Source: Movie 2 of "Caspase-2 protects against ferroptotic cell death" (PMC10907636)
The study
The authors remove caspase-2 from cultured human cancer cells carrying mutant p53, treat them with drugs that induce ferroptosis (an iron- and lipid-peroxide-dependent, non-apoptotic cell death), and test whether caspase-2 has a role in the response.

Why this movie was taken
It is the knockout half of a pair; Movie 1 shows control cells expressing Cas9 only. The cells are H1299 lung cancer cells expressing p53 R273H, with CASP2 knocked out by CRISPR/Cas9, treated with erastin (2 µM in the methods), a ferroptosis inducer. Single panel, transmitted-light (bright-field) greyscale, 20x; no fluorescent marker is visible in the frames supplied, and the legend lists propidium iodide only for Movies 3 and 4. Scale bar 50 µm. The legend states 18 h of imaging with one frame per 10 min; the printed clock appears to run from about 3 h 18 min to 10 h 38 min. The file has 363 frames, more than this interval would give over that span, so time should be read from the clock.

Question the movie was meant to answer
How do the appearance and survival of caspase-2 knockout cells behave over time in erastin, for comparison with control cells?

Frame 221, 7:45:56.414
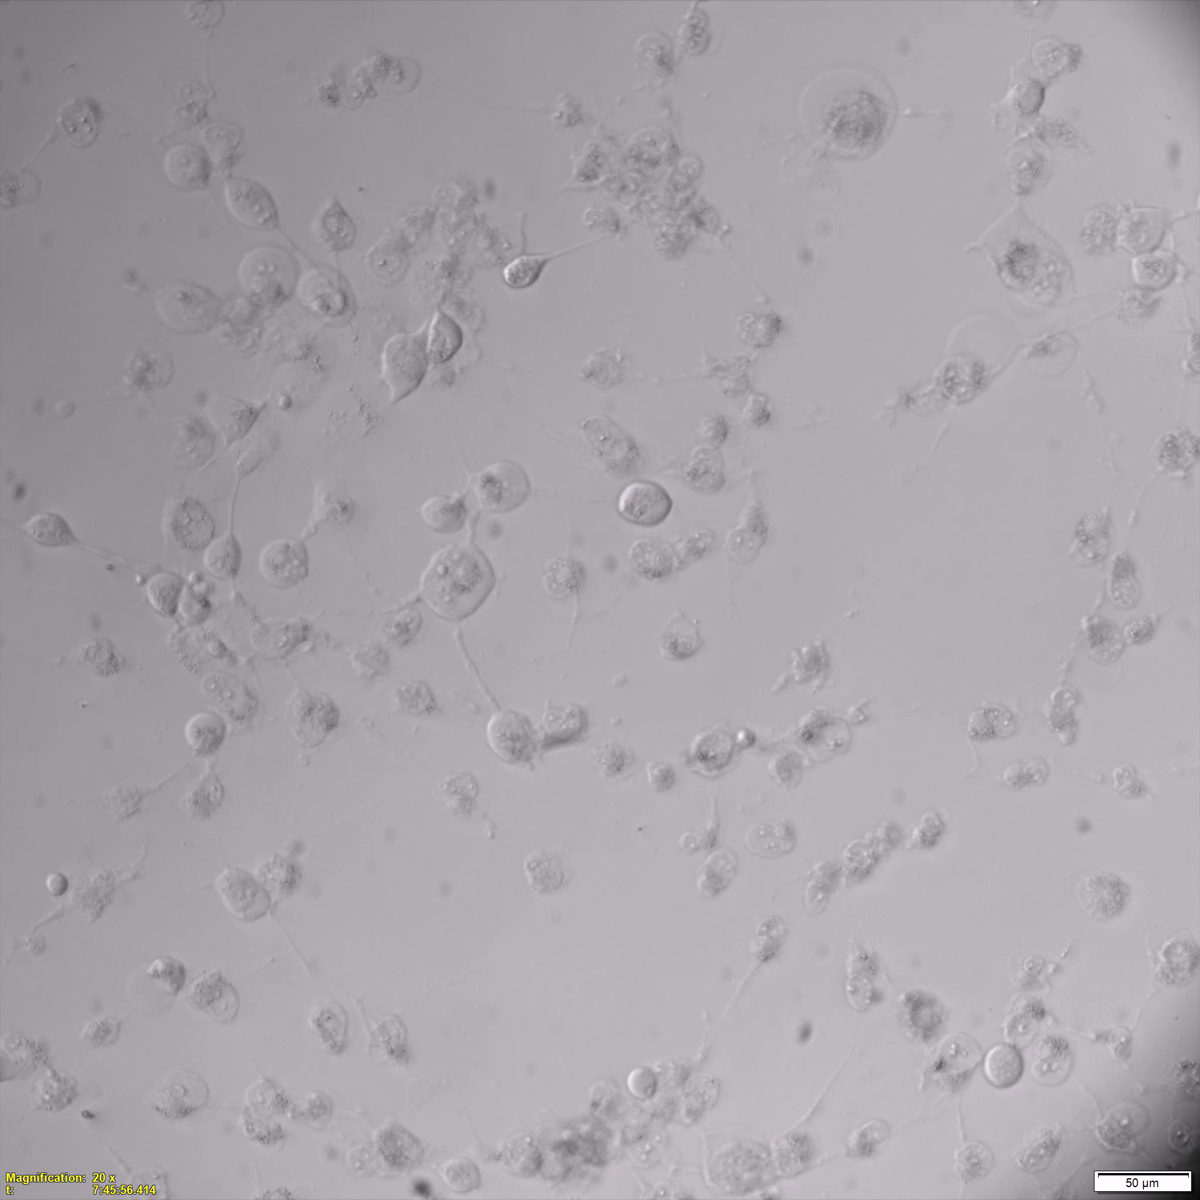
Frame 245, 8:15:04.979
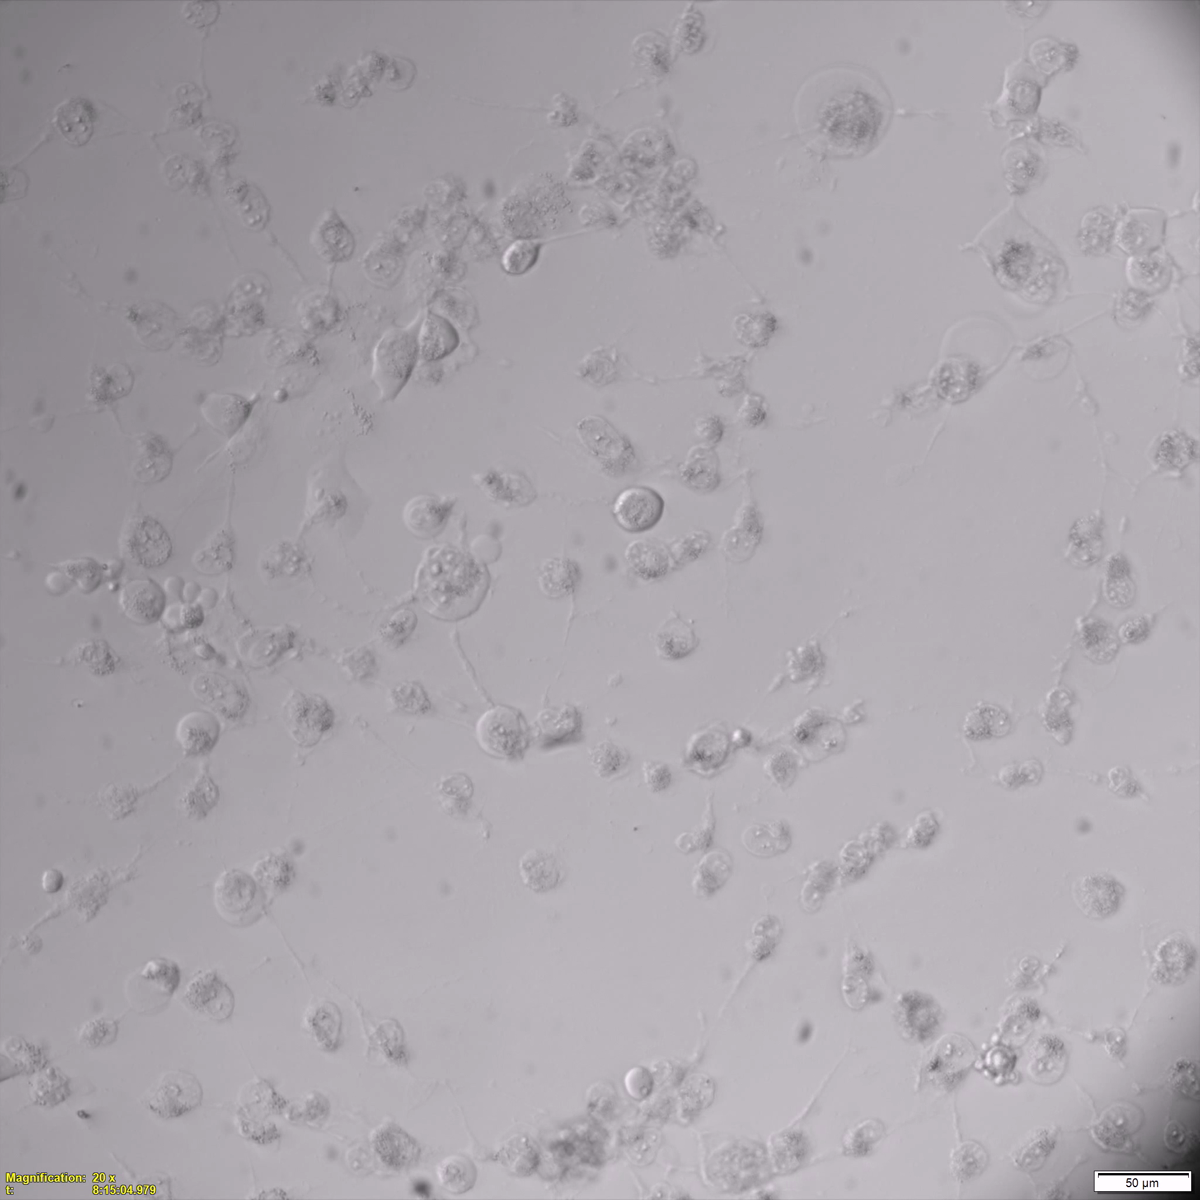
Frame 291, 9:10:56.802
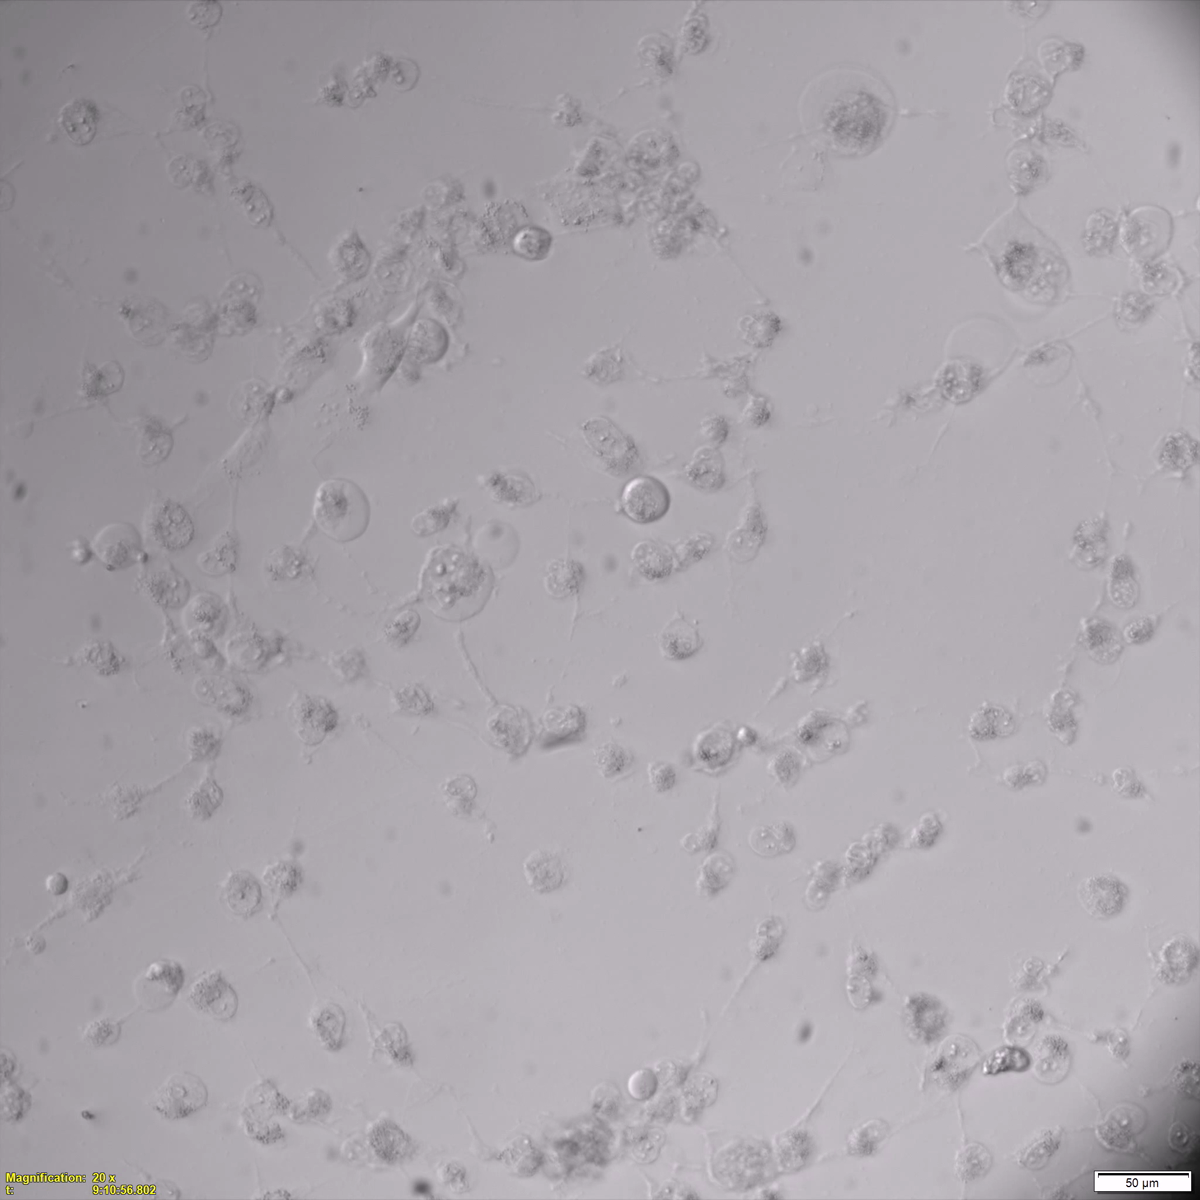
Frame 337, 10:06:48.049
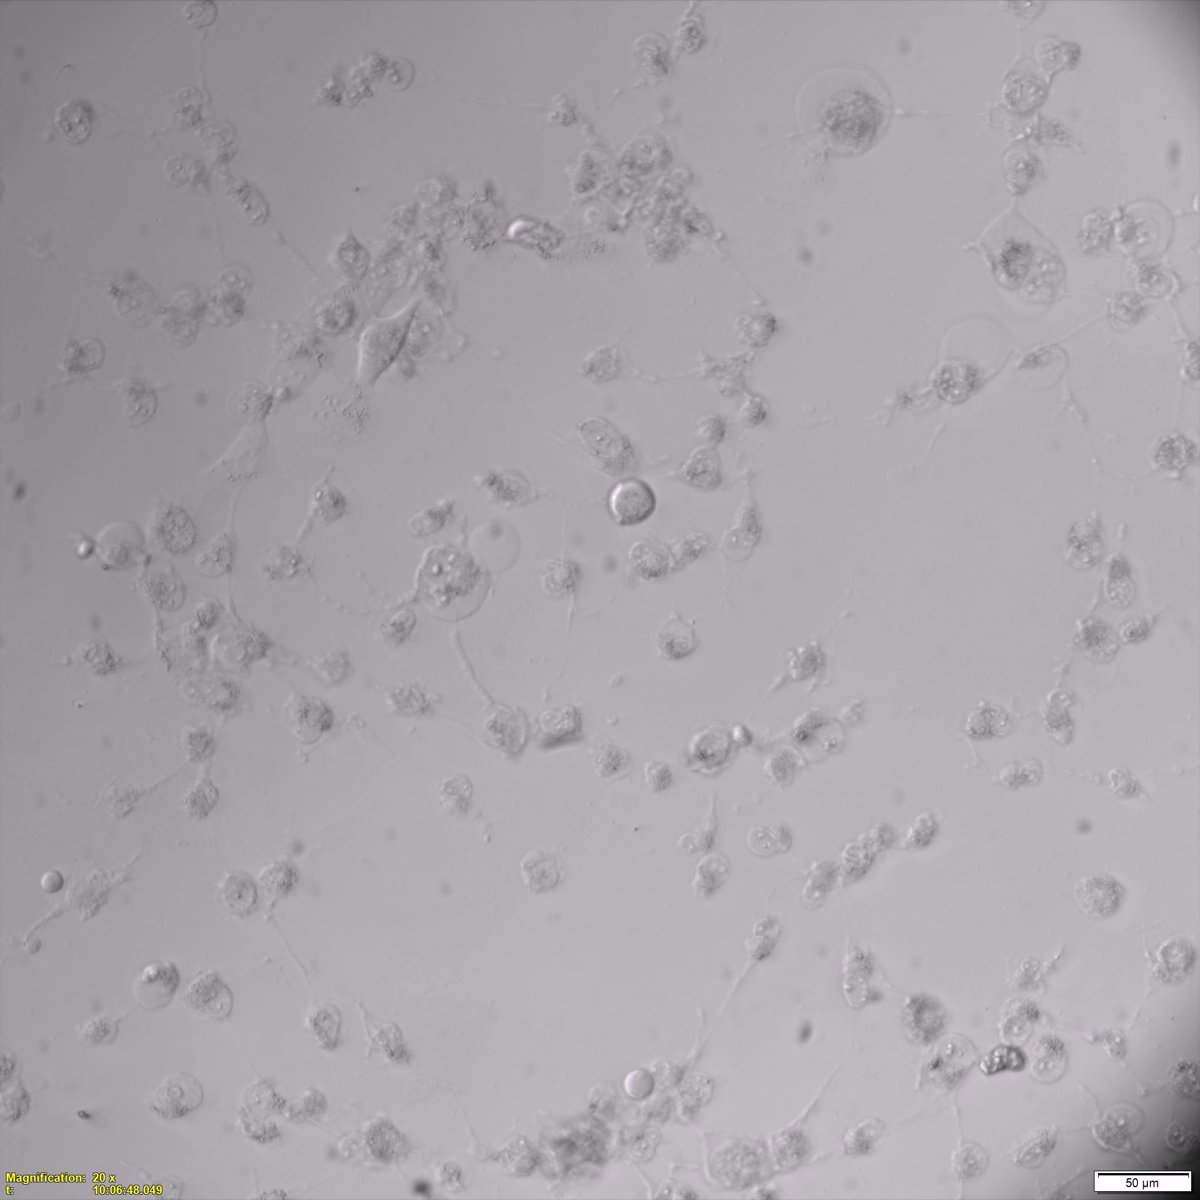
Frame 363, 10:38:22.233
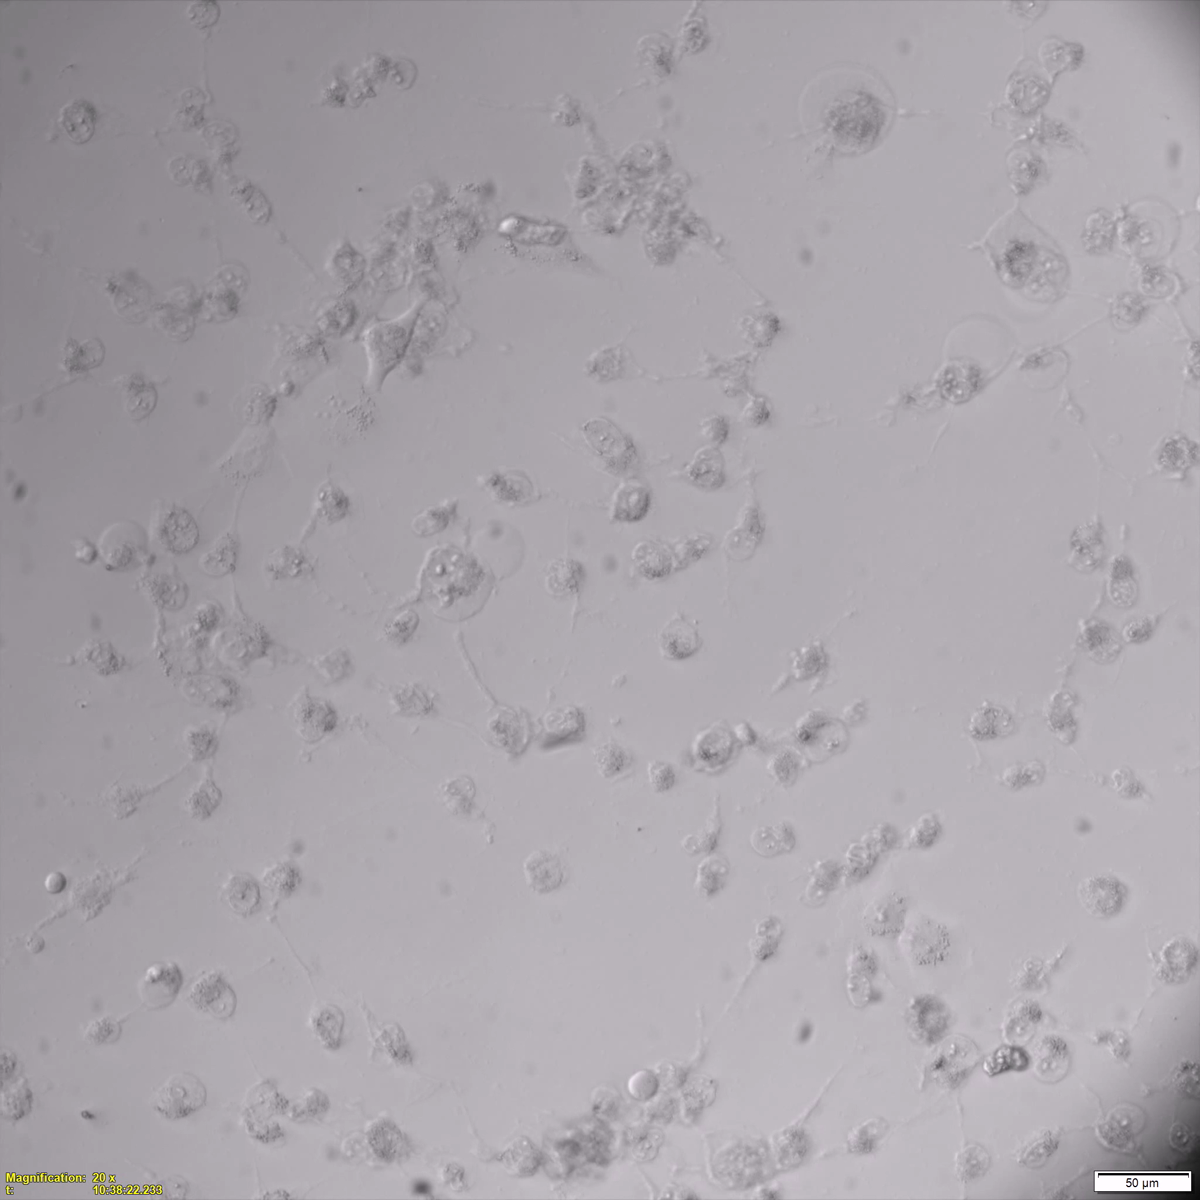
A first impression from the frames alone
Two-lobed floating bodies land twice and flatten into paired granular cells while the attached culture is dead. Seen: a smooth, refractile two-lobed body is present at frame 228 but not frame 221. It becomes a low, granular layer by frame 238, and the notes follow it into two flat bodies that keep shifting, one with a pointed process. A second such body is present at frame 352 but not frame 342, and by frame 363 it is two flat granular domains with thin skirts. Ruptured neighbours shrink and stay still, so outward spreading is unusual. Inference: both arrivals are doublets, so they may be cells shaken loose during or just after division whose daughters reattach. Cells in suspension or near mitosis may then have escaped the collapse. The second event is short enough that rupture on landing remains possible.

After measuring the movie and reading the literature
Two floating cell pairs land among dead cells
In one film of erastin-treated cells, two floating bodies that look like freshly divided cell pairs (2 of 2 seen) landed and spread after many of their neighbours had burst, one of them staying active for nearly three hours, but nothing shows that floating or dividing is what kept them alive.

What cannot be tested comes first. Movie 2 has no death dye or nuclear marker, and the source of the floating bodies is out of view. So whether they are sealed sister cells, and whether floating or dividing protected them, is untested.

Seen: in this one erastin-treated knockout field many cells round up, swell and burst. Two new objects then arrive (2 events, both in Movie 2, 0 in the 3 other movies). The first is absent at frame 225 and present at 226; the second is absent at 347 and present at 348. They score 8.8 and 13.8 as unexplained appearances against 3.8 for the next, and the rest of the field is unchanged apart from shifts of a few pixels.

The second is an oval with a cleft. In about ten minutes it becomes two granular bodies with thin skirts whose edge moves from frame to frame. The first flattens over about six frames and separates into two flat bodies that keep moving for about 2.8 hours. A bursting cell shown beside them balloons, collapses and stops. Landing areas rank in the lowest 4-11% for pattern persistence. Rupture on landing is therefore very unlikely for the first and less firmly excluded for the second, which is followed for 18 minutes.

Some measurements are weaker. At a strict threshold the second footprint grows only from 4,990 to about 6,700 px². The tracker moved one remnant 22 px, against 32 and 24 px for the two daughters. The first motion zone includes a mobile neighbour. The second pair flattens faster than the Movie 1 divisions.

That these are sister cells is an inference. Movie 1 shows attached dividing cells passing through similar doublets and re-spreading, but two stuck cells remain possible.

Protection is not supported. Several attached cells in the same field also stay intact after the first landing, so floating is not needed for survival here, and the pairs may come from an area that had not yet collapsed. Movie 1 is still largely confluent and is a weak control; Movie 4 stops at peak death.

The source text cites these movies for ballooning and bursting. Fig. 2 and the supplementary legends mention no landing. The nearest paper opened reports viable floating cells that reattach in untreated cultures. What is left as new is two filmed landings in a collapsed, drug-treated field. Ferroptosis spreads by contact or by a diffusible signal of limited reach, which makes escape possible, not shown. Testing floaters for viability, DNA content and replating in drug would decide it.

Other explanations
1. Rupture on landing. For: flattening in about 8 frames, thin skirts, strict-threshold growth is small, short follow-up of landing 2. Against: a rupture compared side by side swells as a smooth balloon and then collapses and stays still (one shown); landing 2 has a moving edge and landing 1 keeps moving for hours. About 0.15 for landing 2, 0.05 for landing 1.
2. Two unrelated cells stuck together, or a binucleate cell. For: no nuclear marker, landing 1 out of focus. Against: paired lobes in 2 of 2, cleft in 1 of 2. About 0.25.
3. Splice, stage jump or drift. Against: rest of the field unchanged apart from a shift of about 1 px (225-226) and 5 px (347-348), and a continuous clock. Below 0.02.
4. Cells carried in from an area not yet collapsed. Compatible with the main explanation and needs no resistance; about 0.6 as the reason they are alive. Surviving attached cells in the field fit this and speak against floating being necessary. Source area not imaged.

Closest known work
Nearest, opened by keyword: PMC8124513. Adherent HeLa, C33a and SW620 cultures shed viable floating cells that reattach and grow. Same: viable floaters that reattach. Differs: untreated, other cell lines. What is left as new: two filmed landings of doublets in an erastin-treated, largely collapsed knockout field.
PMC11639682 (opened by keyword): ferroptotic waves cross gaps of 35-118 µm and stop beyond 200 µm, through a diffusible signal. Same: spreading death. Differs: attached sheets; the diffusible signal counts against simple escape by losing contact.
PMC11947162 (opened by keyword): ferroptosis spreads by membrane contact and is lost without contacts. Offers a reason a floating cell could escape; the passages read show no reattachment.
PMC9582274 and PMC10874580 (abstracts only): matrix-detached cancer cells and ferroptosis; no landing described.
PMC10907636 is the source paper (opened).

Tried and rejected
Splice or drift: rejected. Origin within the field: no matching loss found near the times of arrival. Other arrivals: none in the eight further Movie 2 hits and eight Movie 1 hits viewed; lower hits were not all viewed. First tracking script returned nothing and was rerun. The tracker is rough, with one remnant drifting 22 px, so motion rests mainly on the full-rate images. The row labelled attached round cell in a check missed its target and is not used. Searches for mitotic protection from ferroptosis found nothing on point, weak evidence of absence.

